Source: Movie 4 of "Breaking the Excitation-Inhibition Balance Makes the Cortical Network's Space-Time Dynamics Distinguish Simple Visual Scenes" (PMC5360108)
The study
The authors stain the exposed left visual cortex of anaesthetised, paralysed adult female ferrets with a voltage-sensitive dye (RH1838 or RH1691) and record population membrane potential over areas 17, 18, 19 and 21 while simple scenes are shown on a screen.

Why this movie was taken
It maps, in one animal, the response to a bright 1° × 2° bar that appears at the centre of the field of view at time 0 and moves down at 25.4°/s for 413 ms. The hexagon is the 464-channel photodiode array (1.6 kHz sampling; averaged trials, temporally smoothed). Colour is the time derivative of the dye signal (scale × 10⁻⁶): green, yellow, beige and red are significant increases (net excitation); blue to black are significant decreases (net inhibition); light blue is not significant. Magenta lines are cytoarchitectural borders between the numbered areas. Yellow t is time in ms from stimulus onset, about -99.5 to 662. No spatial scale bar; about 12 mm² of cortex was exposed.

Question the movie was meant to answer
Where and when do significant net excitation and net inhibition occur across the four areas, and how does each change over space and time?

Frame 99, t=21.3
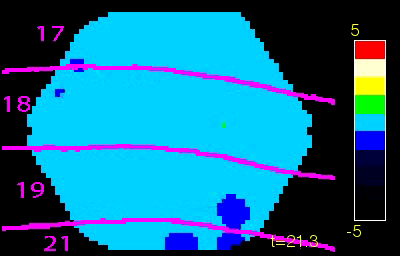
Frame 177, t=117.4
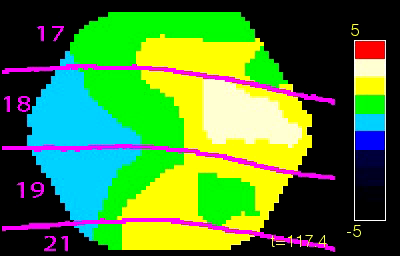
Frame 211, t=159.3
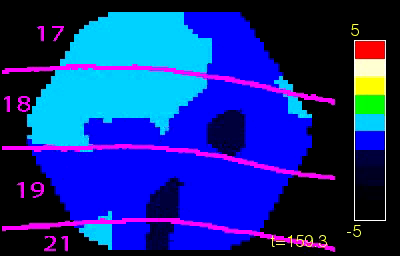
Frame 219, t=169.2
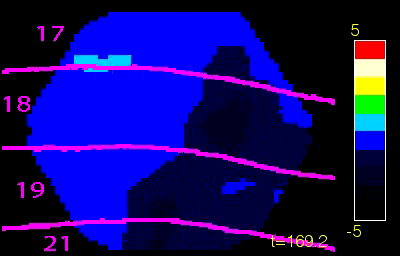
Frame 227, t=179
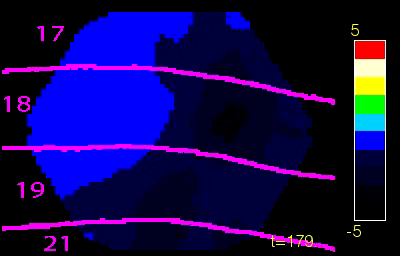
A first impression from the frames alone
One island of area 19 behaves differently through the whole response: early fall, weakest rise, weakest fall, early recovery. Seen: a significant fall sits here at 21-53 ms and enlarges by 53 ms while area 18 is already depolarising. At 95 and 117 ms much the same place is an island of weak rise surrounded by steeper rise. At 169 ms a small island there falls more weakly than its neighbours; at 248-253 ms the same neighbourhood eases early; at 290 ms a separate weak zone opens there; and at 356 ms isolated balanced spots lie nearby. The notes treat these separately. Inference: this may be one population with a low or opposed response, for example surround suppression beside the driven sites or a map location outside the bar's drive. Poor staining or a vessel could explain weak rises and falls, but not easily the early significant fall while neighbours show none.

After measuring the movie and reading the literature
Weakly responding patch between two visual hotspots
A patch of ferret area 19 between the two places that respond most to a central bar stands out as a weak spot in the first response to three of four moving-bar scenes, probably because that bit of the visual map is poorly driven (not tested), while its small early dip stands alone there in only one scene and may be background fluctuation.

First, what could not be tested: there are no raw traces, blank trials, resting fluorescence, vessel image or receptive fields for this spot, so both causes below are inferred.

The first reader proposed that one island of area 19 stands apart through the whole response. Four of six features share the place. A small significant fall covers about 21 diodes at 43 ms. The same neighbourhood is a hole in the rise at 83 ms and a level-1 island at 105-112 ms, and it eases early from its deepest levels at 248 and 290 ms (46-95% overlap, centroids within 1.6 diodes). The 169 ms and 356 ms spots are 2.6 and 0.9 diodes with 3-4% overlap. The patch is not the weakest site, and it returns to baseline late, not early.

The other movies split the rest in two. The weak patch appears in three of four scenes (Movies 4, 5 and 7) and not as an island in Movie 6. The simplest account is map position: the source places a central stimulus at the 17/18 and 19/21 borders, the patch lies between those foci, and ferret maps allow isolated azimuth islands in area 19. Figure 6A,B plots low excitation and inhibition there, and Figure 4 shows the hole at 86 ms and excitation at 643 ms. Against this, the summed first rise is low in all four movies (0th to 30th percentile), as low dye gain would give. Two results speak against low gain: its Movie 4 trough equals its neighbours', and late in Movie 7 it rises more than the 19/21 focus, although that movie's colour scale is half as wide.

The early fall stands alone at this spot in one of four movies. It is absent in Movie 5, where the weak patch is as clear. All four movies show early falls, with uncorrelated maps. In Movie 7 they start at -0.9 ms and cover about 300 diodes, this spot included, and one of the last remnants lies just beside it. With 8-12 trials, blank subtraction and a 40 ms filter, a baseline fluctuation is the likeliest source. The filter also smears onsets by tens of milliseconds, so surround inhibition at 40-60 ms is not excluded.

The text says net excitation always preceded the first net inhibition; Movie 4 as displayed shows the reverse. Unfiltered single-trial and blank traces would decide whether that matters.

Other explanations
1. Surround or feed-forward inhibition beside the foci (about 20% for the early fall). For: location; overlap in time with area 18 NEX; the filter moves a 40-60 ms event to before 20 ms; a fall in nearly the same place in Movie 7. Against: no fall there in Movie 5, which also starts at the CFOV and has the same weak patch; in Movie 7 the fall is array-wide and starts before the bar could act.
2. Low dye gain or a vessel (about 15% for the weak rise). For: summed rise low in 4 of 4 movies. Against: trough of -3 in Movie 4, equal to its neighbours, and the late Movie 7 rise, stronger there than at the 19/21 focus. The second point assumes one animal, which is not stated.
3. One population opposed throughout (about 5%). Against: after 83 ms the sign sequence is the same as elsewhere, the trough equals neighbours, the final return is late, and the weak patch occurs without the early fall in Movie 5.
4. Heartbeat or respiration residue in the early period: would fit Movie 7's array-wide fall; not separable from spontaneous fluctuation here.
5. Colour-band steps: enough for the 2.6-diode and 0.9-diode spots.

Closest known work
Nearest: PMC5360108 (source, opened): Figures 4 and 6 plot the weak patch without naming it; the early fall is not discussed. Left as new: only the early local fall, unproved.
PMC3691547 (passages opened): same laboratory and areas; bars mapped at the 17/18 and 19/21 borders; net inhibition read from the same derivative. In the passages read, the inhibition is delayed (100-150 ms) or tied to occlusion, not an early area 19 fall.
PMC7574738 (passages opened): ferret retinotopy of areas 17-21 after Manger 2002; beyond 20 degrees, azimuth lines in areas 18 and 19 can form an 'island and bridge' pattern. Makes an undriven patch plausible; no imaging of this patch.
PMC2936513 (passages opened): cat dye imaging and a neural-field model with suppressive effects between successive stimuli; not this effect.

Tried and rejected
'Too early to be visual' as proof of noise: not usable; simulated steps at 40-60 ms smoothed with sigma 40 ms reach 20% of peak slope at -32 to -12 ms.
A generic simulation of smoothed noise against a short baseline gave false falls in 20-36% of channels at z < -2 and 8-25% at z < -3; it shows the risk only and does not reproduce the paper's test or its false-discovery step.
Low gain as the sole cause: less likely but not excluded (see rivals).
'The patch responds well in Movie 6': dropped; it reaches level 2 but its summed rise is only at the 19th percentile.
My first island region sat near the 19/21 line and one neighbour ran off the hexagon; remeasured. Levels -2 before 75 ms in Movie 6 and -4 in the hole list are black overflow or off-hexagon pixels and were ignored.
Literature searches gave no report of this early fall.

